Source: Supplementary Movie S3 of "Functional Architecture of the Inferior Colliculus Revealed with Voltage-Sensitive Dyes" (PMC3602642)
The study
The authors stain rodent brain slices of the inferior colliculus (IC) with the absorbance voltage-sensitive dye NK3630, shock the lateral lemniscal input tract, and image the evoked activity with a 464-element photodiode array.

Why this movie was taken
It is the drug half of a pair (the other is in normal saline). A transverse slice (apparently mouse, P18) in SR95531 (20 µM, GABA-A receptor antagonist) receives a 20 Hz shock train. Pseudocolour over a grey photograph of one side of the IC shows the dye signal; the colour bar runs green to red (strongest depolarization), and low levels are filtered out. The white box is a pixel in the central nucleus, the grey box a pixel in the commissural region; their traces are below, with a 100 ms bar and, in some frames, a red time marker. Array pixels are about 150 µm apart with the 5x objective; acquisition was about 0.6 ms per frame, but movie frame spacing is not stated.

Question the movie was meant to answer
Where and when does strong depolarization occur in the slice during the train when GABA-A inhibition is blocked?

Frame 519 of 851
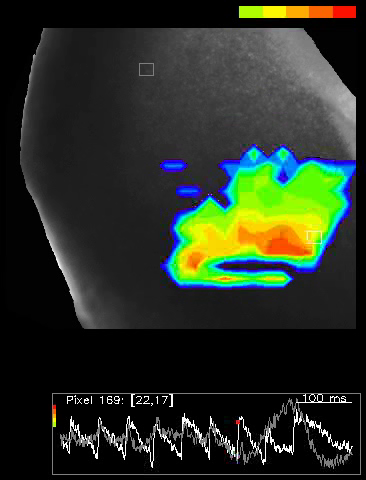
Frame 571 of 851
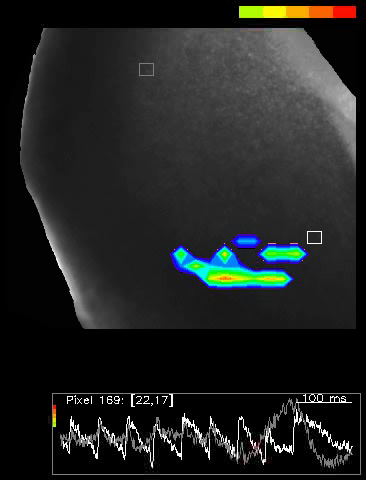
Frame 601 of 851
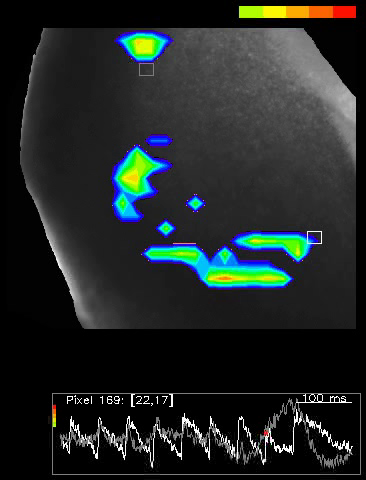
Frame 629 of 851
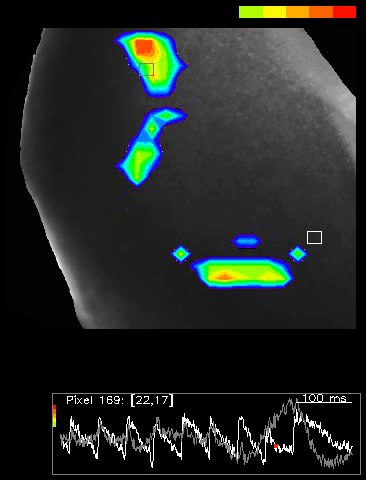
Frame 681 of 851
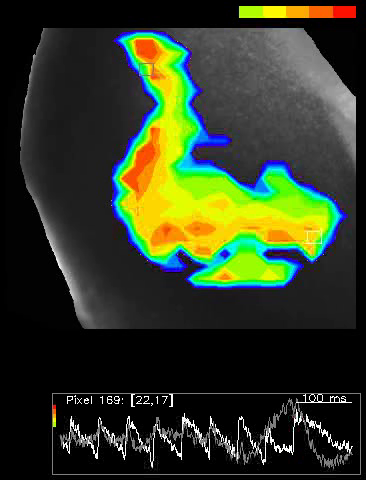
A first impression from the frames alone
A slow commissural wave starts from a low before the eighth volley and grows while the central nucleus is quiet. The commissural trace begins climbing around frames 571-577. A coherent patch is strong by frame 600, and by 629-669 the commissure is near maximum and joined to a second focus, while the central nucleus pixel is in its trough. The wave is therefore not a simple relay of the current volley. Delayed recurrent glutamatergic excitation with NMDA-receptor current, or rebound after the preceding low, are candidates (inference). The timing is clear; the mechanism is not.

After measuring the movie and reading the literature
Slow commissural wave between shocks, already in paper
In one drug-treated slice recording, the tract linking the two halves of the auditory midbrain starts to light up about 20-30 ms before the eighth visible shock and peaks around the ninth, a wave the source paper already reports and plots.

The movie shows a disinhibited slice of inferior colliculus receiving 20 Hz shocks. The first reader noticed that late in the train the commissural region begins to depolarize before the next shock and keeps growing while the central nucleus is quiet. The tests that would give a cause (changed train length, receptor block, a dye-free wavelength during the train, whole-cell recording) cannot be run from the movie, so the cause stays untested.

The timing holds, for 1 of 9 cycles in 1 drug recording. One file frame is 0.62 ms and the eighth and ninth visible volleys fall at frames ~600 and ~681. The commissural trace leaves its trough at ~550-568, 20-31 ms before shock 8; the four steepest of 134 inter-shock windows all lie there. Coloured commissural area appears at 587 and plateaus from ~641 with the intermediate strip almost joined.

Two measurements narrow it. Pre-shock commissural colour is as large before shock 5 as before shock 8, and smaller ramps precede shocks 4 and 6, so only the steep sustained rise is special. And the central nucleus does answer shock 8, briefly, before settling near its baseline.

In the matched saline movie 9 of 9 central-nucleus volleys are detected and 0 of 9 cycles carry the wave. The other two movies have no GABA-A blocker and do not test it.

The wave is therefore not a relay of shock 8. I favour a delayed network response of disinhibited tissue (about 65%). A slow response to shock 7 is a version of this and stays open, because the averaged trace in Figure 9B climbs just after shock 7. Rebound is less likely, as the low is not shown to be hyperpolarization. Movement or wobble is not excluded: a ventromedial patch runs roughly in antiphase, though six-trial averaging and drug dependence argue against it. Separate studies make recurrent excitation and slow NMDA current plausible; neither was tested on this wave.

The source paper already has the result. It calls these frames the main features of interest, says commissural propagation occurred between the eighth and ninth shocks, and contrasts it with saline. Figures 8B, 8C and 9B plot the wave, including its early rise. It adds data from 19 slices and leaves the origin open. 

What is left beyond its text is a number for the lead, and a weak hint that the medial edge grows first, contradicted in part by an early dorsomedial spot. This is a correct observation of a published finding.

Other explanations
1. Long-latency or summating response to shock 7. For: the Fig 9B region trace rises just after shock 7. Against: earlier shocks gave fast commissural events peaking within ~10 ms and no such slow rise. About 35%; it is a version of the best explanation and cannot be separated from it here.
2. Rebound from the preceding low. For: the trace falls to ~461 px from a 438 px baseline before rising; the paper describes rebound circuits in other slices. Against: the low has not been shown to be hyperpolarization, GABA-A inhibition is blocked, no nickel test was made here. About 10%.
3. Optical or mechanical artefact or slow baseline wobble. For: ventromedial patch in rough antiphase (r=-0.38 after frame 540); small slow wobble before the train in Fig 8Ci; 640 nm control illustrated for single shocks only. Against: survives six-trial averaging, drug-dependent, perfusion off. The photograph is static, so movement cannot be measured. About 15%.
4. Display threshold only. Rejected: the plotted trace rises before the overlay crosses threshold.

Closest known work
PMC3602642 (opened): nearest known; the same recording, same wave, same reading as propagation not locked to a shock. Left as new: only the number for the lead (20-31 ms, one recording).
PMC10245754 (opened at passages): gabazine plus strychnine in IC slices gives prolonged recurrent excitation; whole-cell and optogenetic, no commissural imaging.
PMC10168349 (opened at passages): commissural inputs to VIP neurons use slow GluN2D NMDA receptors and summate in 30 Hz trains; no wave shown.
PMC8592998 (opened at passages): voltage imaging of bicuculline-induced oscillations in motor cortex slices, with cited background of ~10 Hz rhythms; different tissue, spontaneous.
PMC9178209 (opened at passages): commissural projections are mixed GABAergic and glutamatergic; anatomy.

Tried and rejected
Miscounted volley: nine onsets found, shock 8 at ~600. Overlay-threshold illusion: trace and overlay agree for shock 8. Chance slope: rejected, the four steepest of 134 windows all lie just before shock 8. Filter smear: rejected from sharp ICC edges. Speed or direction along the strip: too noisy. Pre-shock colour unique to shock 8: rejected, shock 5 has as much. Alternate-cycle pre-shock ramps: not claimed; the trace and overlay disagree on which cycles have them. Fig 8Ci as an independent replicate: not counted; its stunted second-last ICC response and wave resemble this recording, so it may be the same run with one more shock shown (inference).

